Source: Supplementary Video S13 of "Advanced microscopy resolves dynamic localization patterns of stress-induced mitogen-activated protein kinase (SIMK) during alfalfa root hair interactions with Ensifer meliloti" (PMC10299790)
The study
The authors use live light-sheet imaging and immunolabelling of alfalfa (Medicago sativa) lines with altered SIMK levels to examine where this stress-induced MAP kinase is found in root hairs during early interaction with nitrogen-fixing Ensifer meliloti.

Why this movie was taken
It is one of the time-lapse recordings of living, intact roots, made at the infection pocket stage (an infection pocket is the chamber in a curled root hair that encloses rhizobia). The plantlet constitutively overexpresses GFP-SIMK (green); the bacteria make mRFP (magenta). It was inoculated 3-4 days before imaging and embedded in 1% low-melting agarose medium containing 1 µm fluorescent beads, so some round spots may be beads. Light-sheet z-stacks (10x/0.5 detection objective) were taken every 2 min; the printed clock runs from 0 to 118 min. Single panel. No scale bar is visible; whether it shows a projection or one section is not stated.

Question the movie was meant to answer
Where is GFP-SIMK in the root hair relative to the rhizobia, and does its distribution change or not over about two hours?

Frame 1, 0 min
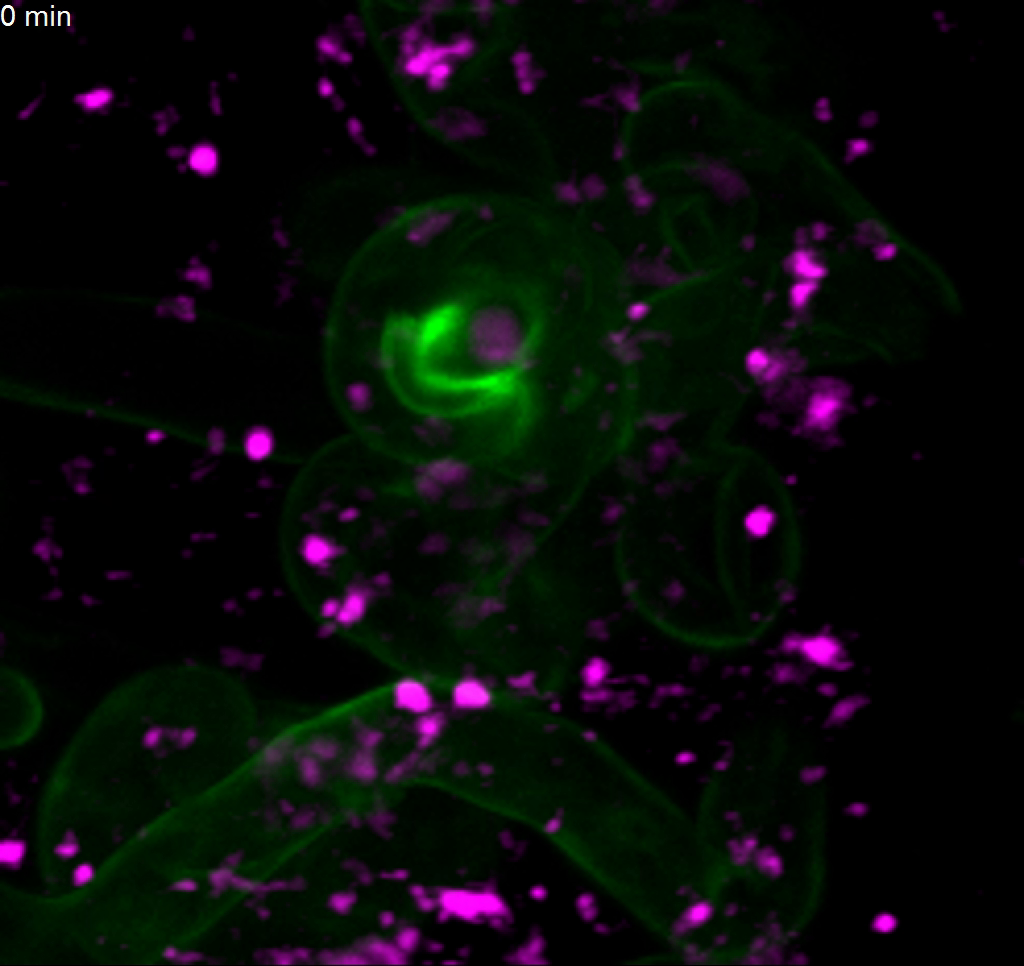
Alfalfa root hairs are single tubular epidermal cells, with a thin layer of cytoplasm pressed against the wall by a large vacuole. In this symbiosis, Nod factors from compatible rhizobia redirect tip growth so that the hair curls and traps bacteria in an infection pocket. There they multiply, the wall is remodelled, and an inward-growing infection thread can start. SIMK is a MAP kinase that relays signals by phosphorylating other proteins. Because this plantlet makes GFP-SIMK constitutively, the signal reports where the protein is, not whether its gene is induced or the kinase is active.

One strongly curled hair already concentrates GFP-SIMK in nested arcs partly surrounding a rounded mRFP body, while neighbouring hairs carry only faint signal, mostly along their edges. The body is probably a colony of rhizobia enclosed in the pocket: it is broader and dimmer than the compact bright spots, some of which may be beads. The arcs may mark SIMK recruited to the pocket, but cytoplasm thickened or folded there would also look bright, and no free-GFP or cytoplasmic reference is shown. No infection thread is evident. The next two hours test whether this accumulation persists, shifts or disperses.

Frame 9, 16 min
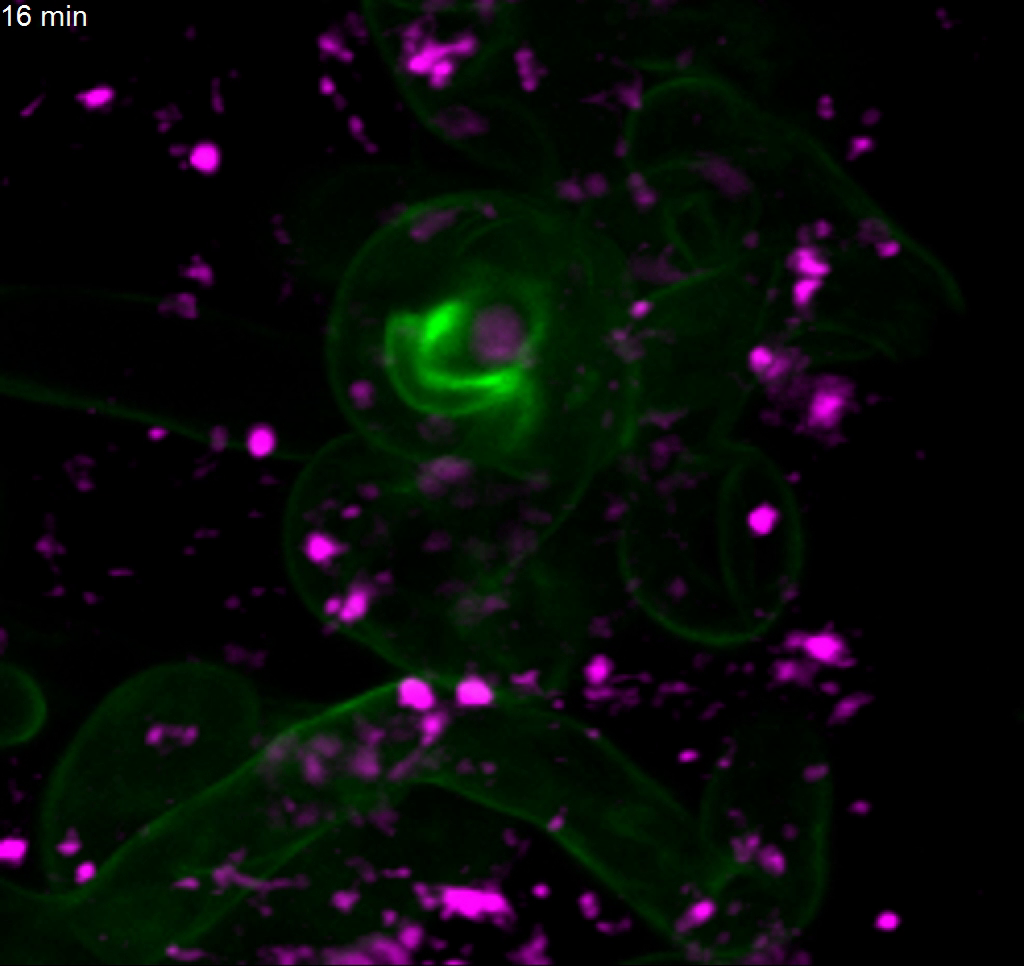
The curled hair holds GFP-SIMK in the same place for these 16 minutes: the nested arcs still cup the probable rhizobial colony on the same sides, at similar brightness. The colony itself neither visibly enlarges nor sends out an infection thread. The slight displacement is shared by hairs and surrounding spots, so it is drift rather than growth.

Cytoplasmic streaming and diffusion of a soluble protein usually redistribute material within seconds to minutes, so this is not a passing pulse. Something must maintain the pattern, probably either SIMK binding at the pocket or a stable pool of cytoplasm around it, through which individual molecules may still exchange. Persistence alone cannot separate these.

The long neighbouring hair shows how fast cytoplasm can move here. In its descending arm, GFP-SIMK forms a bright strand at 2 min, a compact patch at 4 and a loop around a dark space at 6, then breaks into other strands, while the hair's edges stay put. The dark space is probably a lobe of the vacuole, and the hair is alive.

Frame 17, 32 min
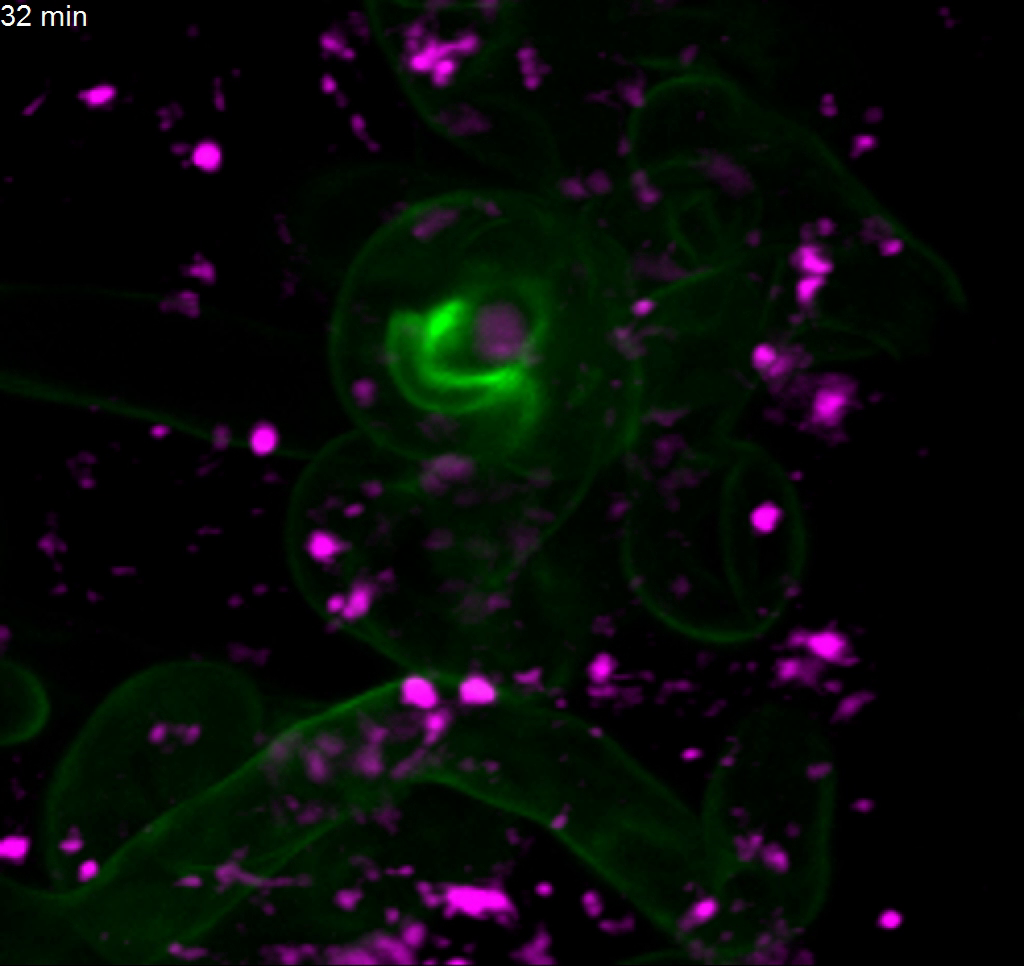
The curled hair maintains its GFP-SIMK accumulation with no convincing change through 32 minutes: both arcs and the weaker rim on the colony's far side keep their places and approximate brightness, and the small displacement is again shared drift.

The steady layout does show how the two partners fit together. The probable rhizobial colony sits in a gap with little GFP-SIMK, and the kinase lies around it rather than over it. That is what an infection pocket predicts, because the trapped bacteria are still outside the plasma membrane, while SIMK is in the host cytoplasm. The arcs are much stronger on one side, so host cytoplasm or SIMK is probably distributed unevenly around the pocket.

The colony's unchanged size says little, since rhizobia typically take hours to double. In other legumes, infection threads advance several micrometres per hour, so a slow or out-of-plane start could still be missed here.

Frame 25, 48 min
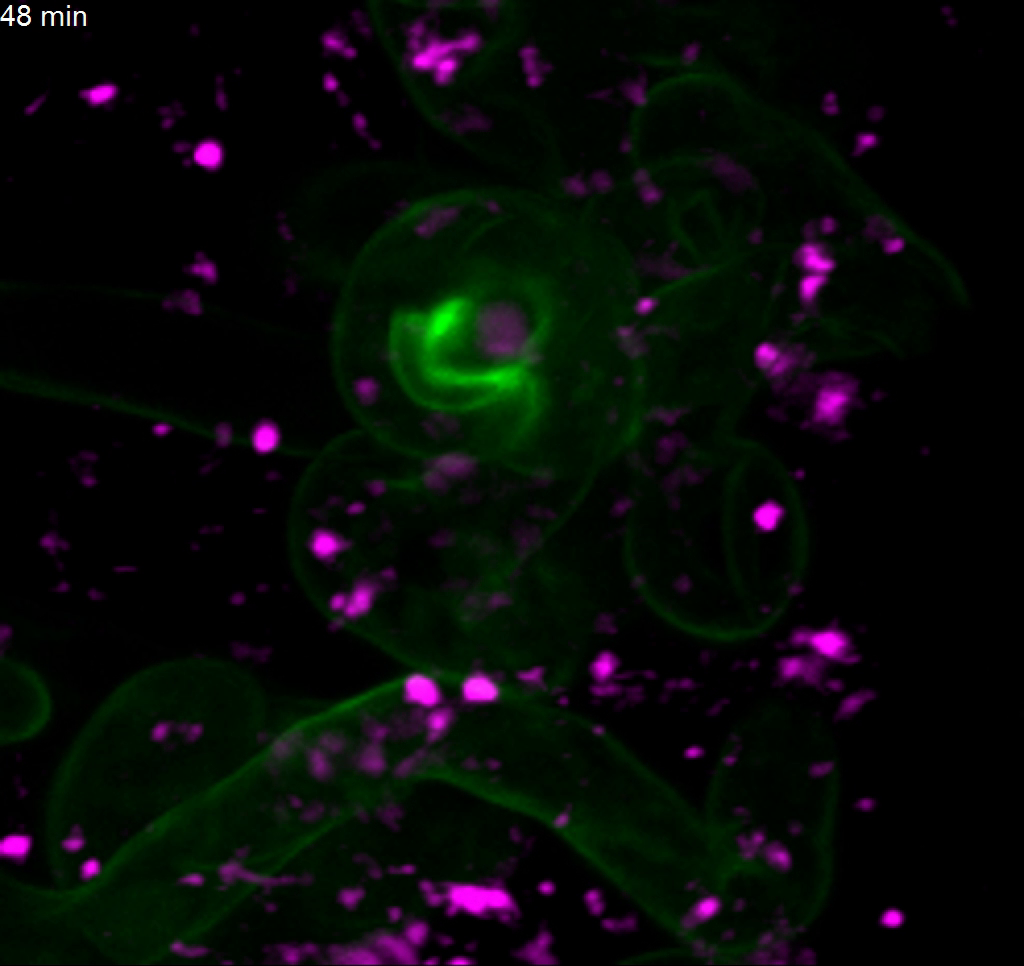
The curled hair keeps its GFP-SIMK around the pocket through 48 minutes, with arcs, far-side rim and probable colony all unchanged apart from shared drift. Elsewhere the host cytoplasm is not frozen: patches and strands of GFP-SIMK come and go inside the long neighbouring hair, most clearly along its descending arm, and in the swollen region just below the curl, where denser cytoplasm shifts around dark spaces that are probably vacuole lobes.

The curl itself is much quieter, not only at the pocket. Most of its dimmer cytoplasm hardly changes either, so the steady arcs could reflect a generally still curl rather than SIMK held at one site. One exception is a thin curved strand beside the pocket, within the curl's outline: it is clear at 42 to 44 min and gone by 48. If it belongs to this hair and not to one overlapping it, some of the curl's cytoplasm does move.

The long hair offers another comparison. Several mRFP patches lie on or over it, yet none has a comparable GFP-SIMK cup. Bacterial proximity alone therefore does not seem enough to concentrate the kinase; enclosure in a curl may matter. Some patches could lie at another depth or be beads, so this is suggestive only.

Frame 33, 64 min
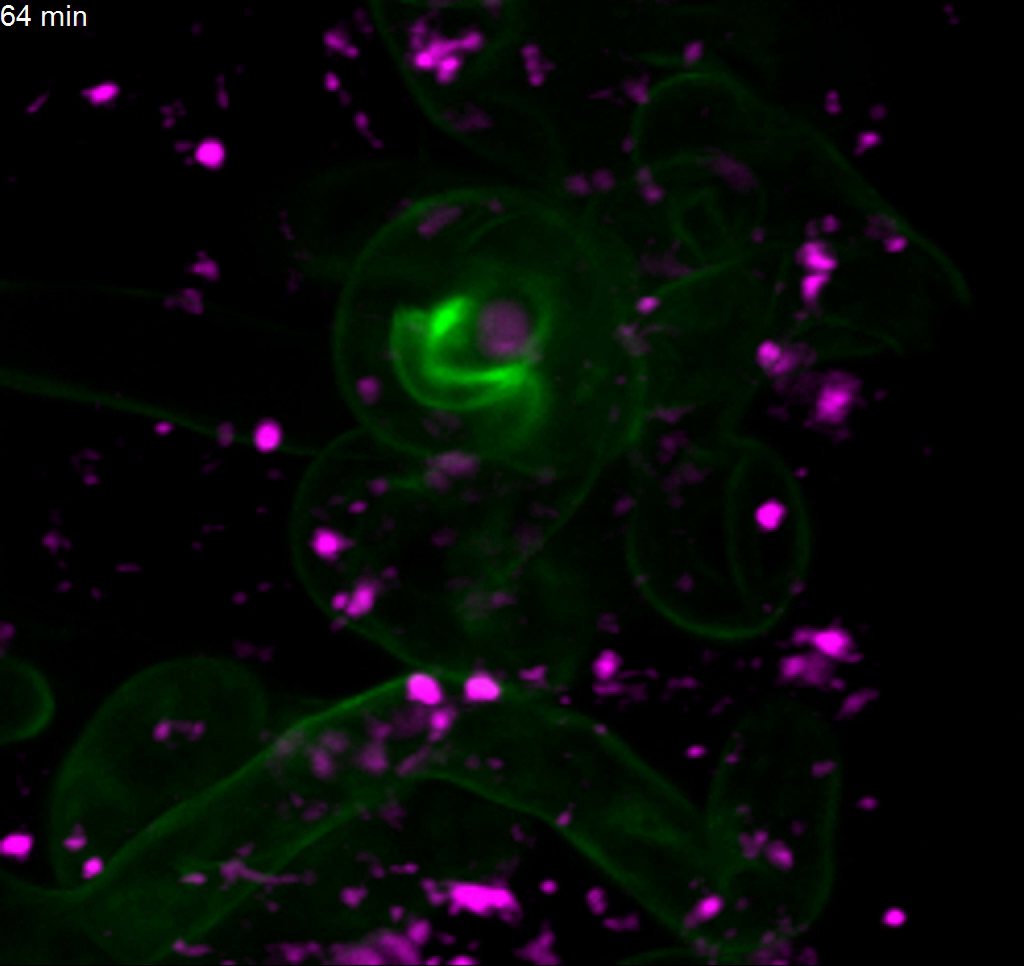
The curled hair still holds GFP-SIMK around the pocket at 64 minutes, with the same arcs and far-side rim, and the probable colony shows no growth or infection thread.

The long neighbouring hair gives a clear sign of moving cytoplasm. In its descending arm, a GFP-SIMK strand is visible at 54 minutes, a loop around a dark space at 56, and only loose patches from 58 onward. These are probably cytoplasmic strands being remodelled around lobes of the vacuole, a process that in other plant cells, root hairs included, depends on actin (PMC4411111). The strands form no lasting accumulation.

The curl shows a smaller change of the same kind. The thin curved strand beside the pocket is back, strong from 54 to 60 minutes and bordering a dark space, and has mostly broken up by 62 to 64. If it lies in the curled hair, that cell's cytoplasm also rearranges within minutes, while the pocket pattern has lasted more than an hour. Most of the curl stays still, however, and the strand could lie in an overlapping hair. The pocket cytoplasm could be locally stabilised, for example by the cytoskeleton, without SIMK itself being bound there.

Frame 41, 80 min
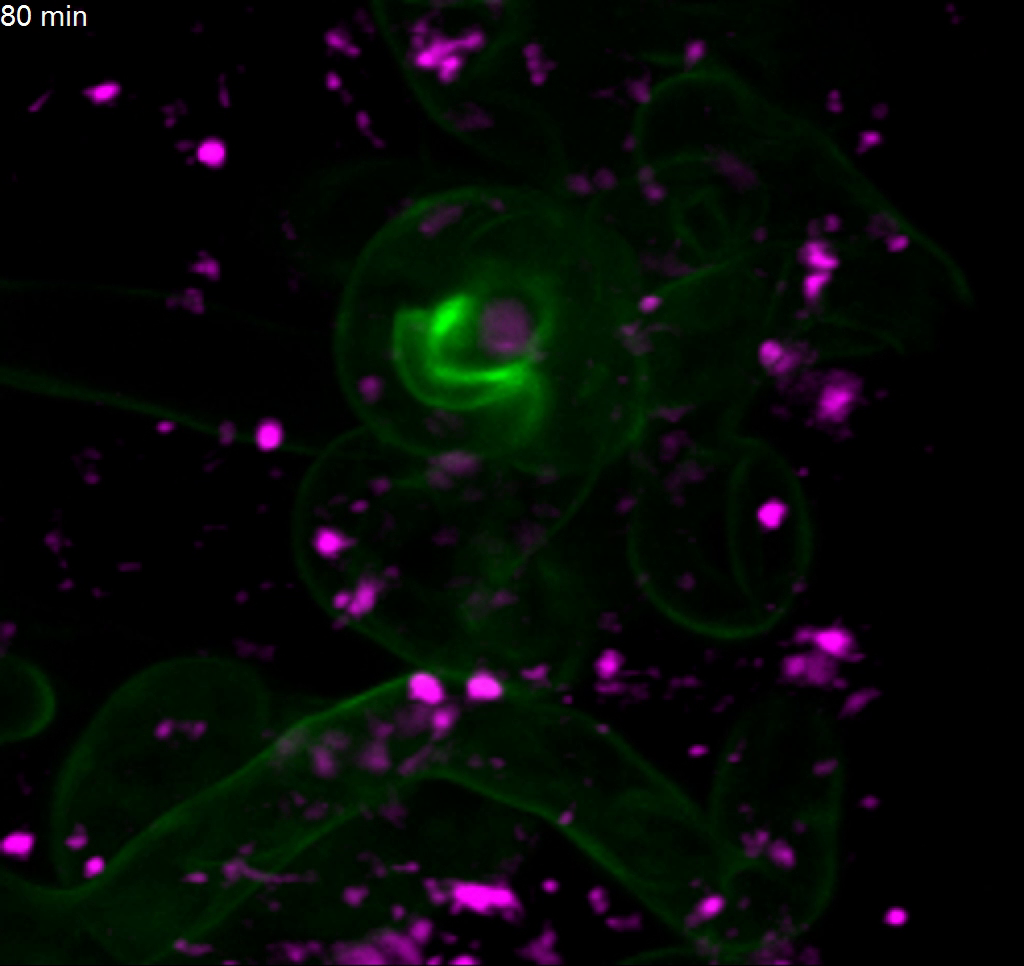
The curled hair keeps GFP-SIMK around its pocket through 80 minutes: both arcs and the far-side rim retain their places and relative brightness, and the probable colony neither grows nor sends out a visible thread. Location does not report activity. In salt-stressed alfalfa roots SIMK is activated within 2 minutes and stays active for at least an hour (PMC4036504), whereas other MAP kinase responses are brief; here SIMK could be steadily active, inactive, or cycling between the two without moving.

The long neighbouring hair still rearranges its cytoplasm. Patches in its descending arm give way to strands, and by 76 to 80 minutes a curved strand borders a darker space, probably a vacuole lobe. Cytoplasmic remodelling therefore continues more than an hour into imaging, which argues against a general arrest of the root hairs.

The swollen region below the curl is almost as active, its denser cytoplasm shifting around dark spaces. A wall bordering it runs up to the curl's outline, so it is possibly the curled hair's own shank; if so, this cell is alive and its cytoplasm moves just outside the quiet curl. Overlap of two hairs remains possible.

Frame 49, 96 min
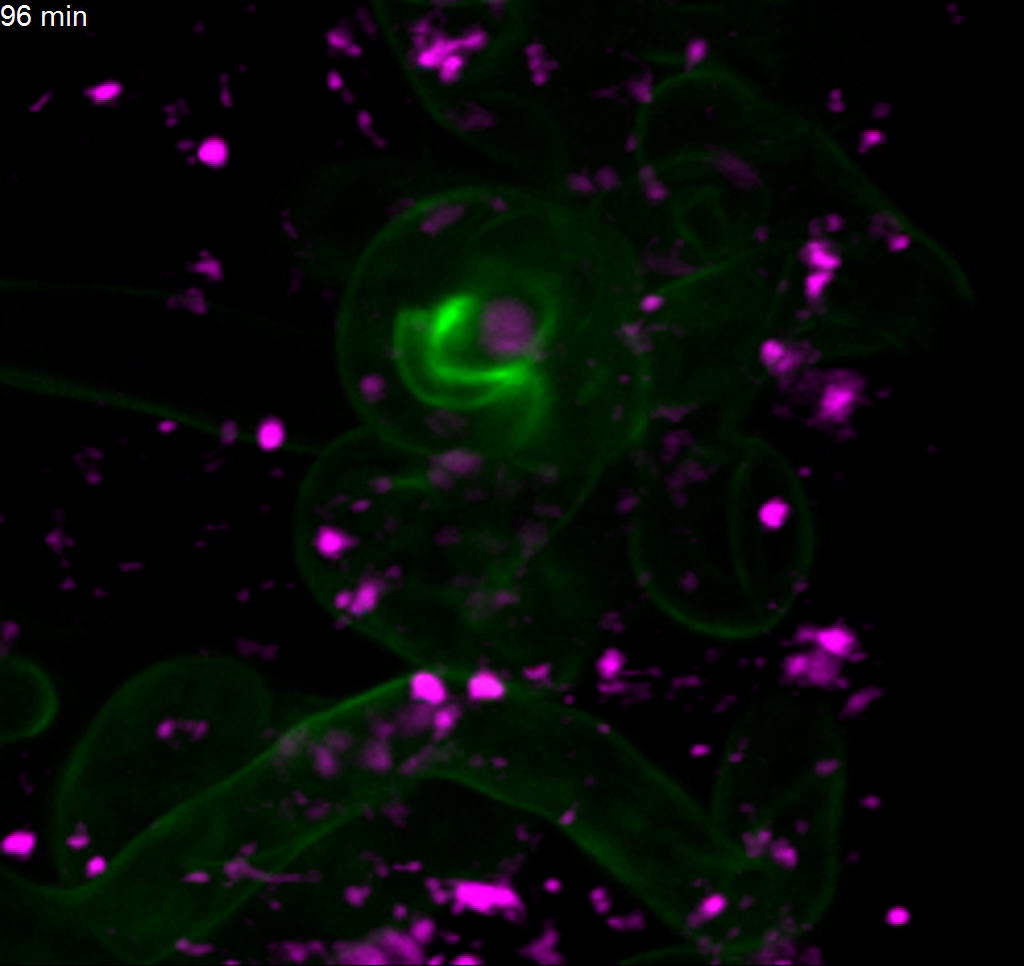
The curled hair keeps GFP-SIMK around its pocket through 96 minutes. The arcs and far-side rim stay in place, and slight differences in the dim zone between the arcs are too small to call redistribution. The probable colony shows no growth or visible thread. Its mRFP brightens by about a fifth between 80 and 94 minutes, but scattered bacteria brighten with it, so this is not multiplication in the pocket.

The surrounding cytoplasm keeps reorganising. In the long hair, the curved strand seen at 80 minutes is lost within a few minutes, leaving diffuse, patchy signal. By 96 minutes a thin diagonal strand crosses its upturned end, which appears to be the same cell because the outer wall runs on around the bend. Probable transvacuolar strand remodelling thus reaches from the arm into the tip.

The swollen region below the curl changes too: at 94 to 96 minutes cytoplasm reaches across what had been a large dark space, probably a vacuole lobe. A short bright strand at its upper edge, present from the start, brightens by roughly a third at 96 without moving, so it probably marks a stable fold or junction into which more GFP-SIMK-containing cytoplasm has flowed. If this region belongs to the curled hair, that cell is not stalled, though local cytoplasmic stabilisation remains as plausible as SIMK binding.

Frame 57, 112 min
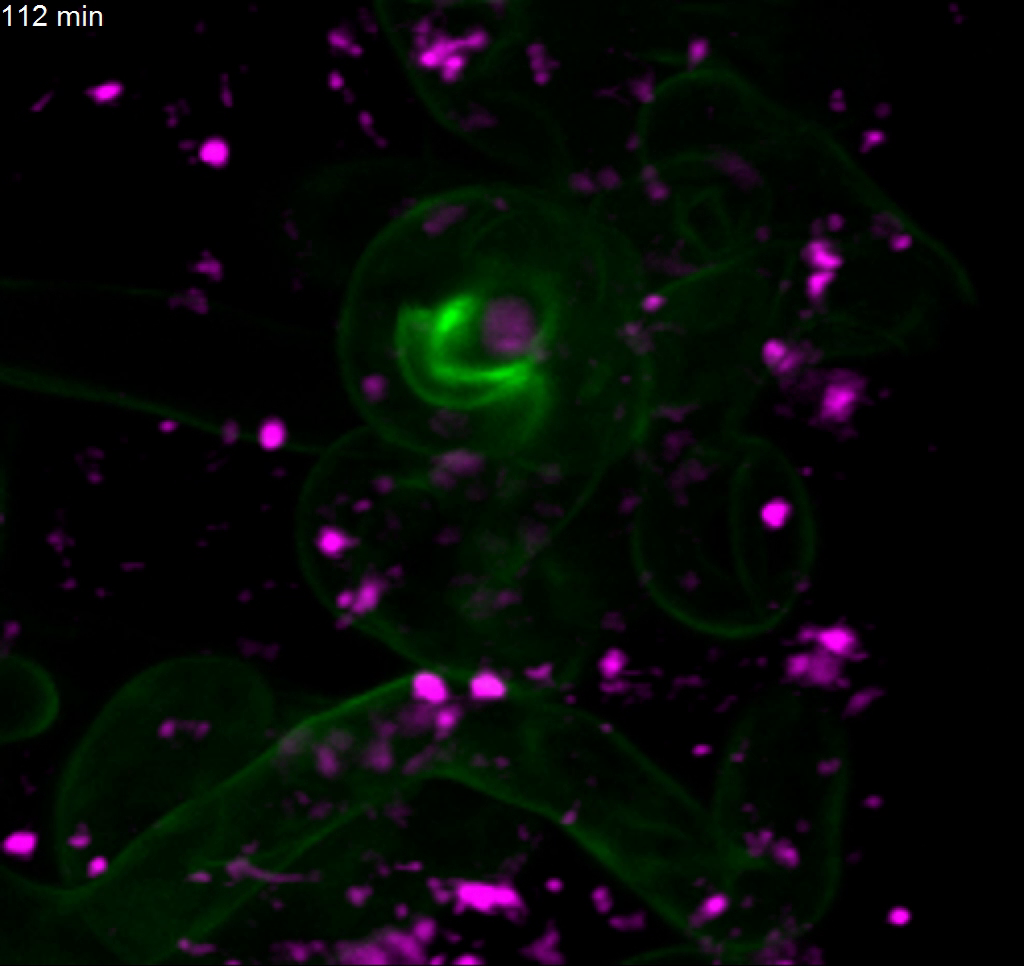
The curled hair keeps GFP-SIMK cupped around the pocket through 112 minutes. Small differences at the outer arc's end do not amount to redistribution, and the probable colony shows no growth or visible thread.

The long hair goes through another round of cytoplasmic remodelling. In its descending arm a bright strand arches over a dark space at 98 minutes, becomes a compact, elongated patch at 102 to 106, and bounds a dark space, probably a vacuole lobe, as a faint loop at 108. By 112 minutes only thin strands remain. The diagonal strand in its upturned end was already gone by 98, as expected of a short-lived transvacuolar strand.

Below the curl, the short strand at the upper edge of the swollen region has kept its place and faded back close to its earlier brightness, while the diffuse GFP-SIMK deeper in that region keeps shifting. Stable and mobile host structures therefore sit side by side there, away from any obvious pocket. Some folds or junctions evidently hold GFP-SIMK for two hours without enclosed bacteria, so persistence alone does not demonstrate SIMK binding at the pocket.

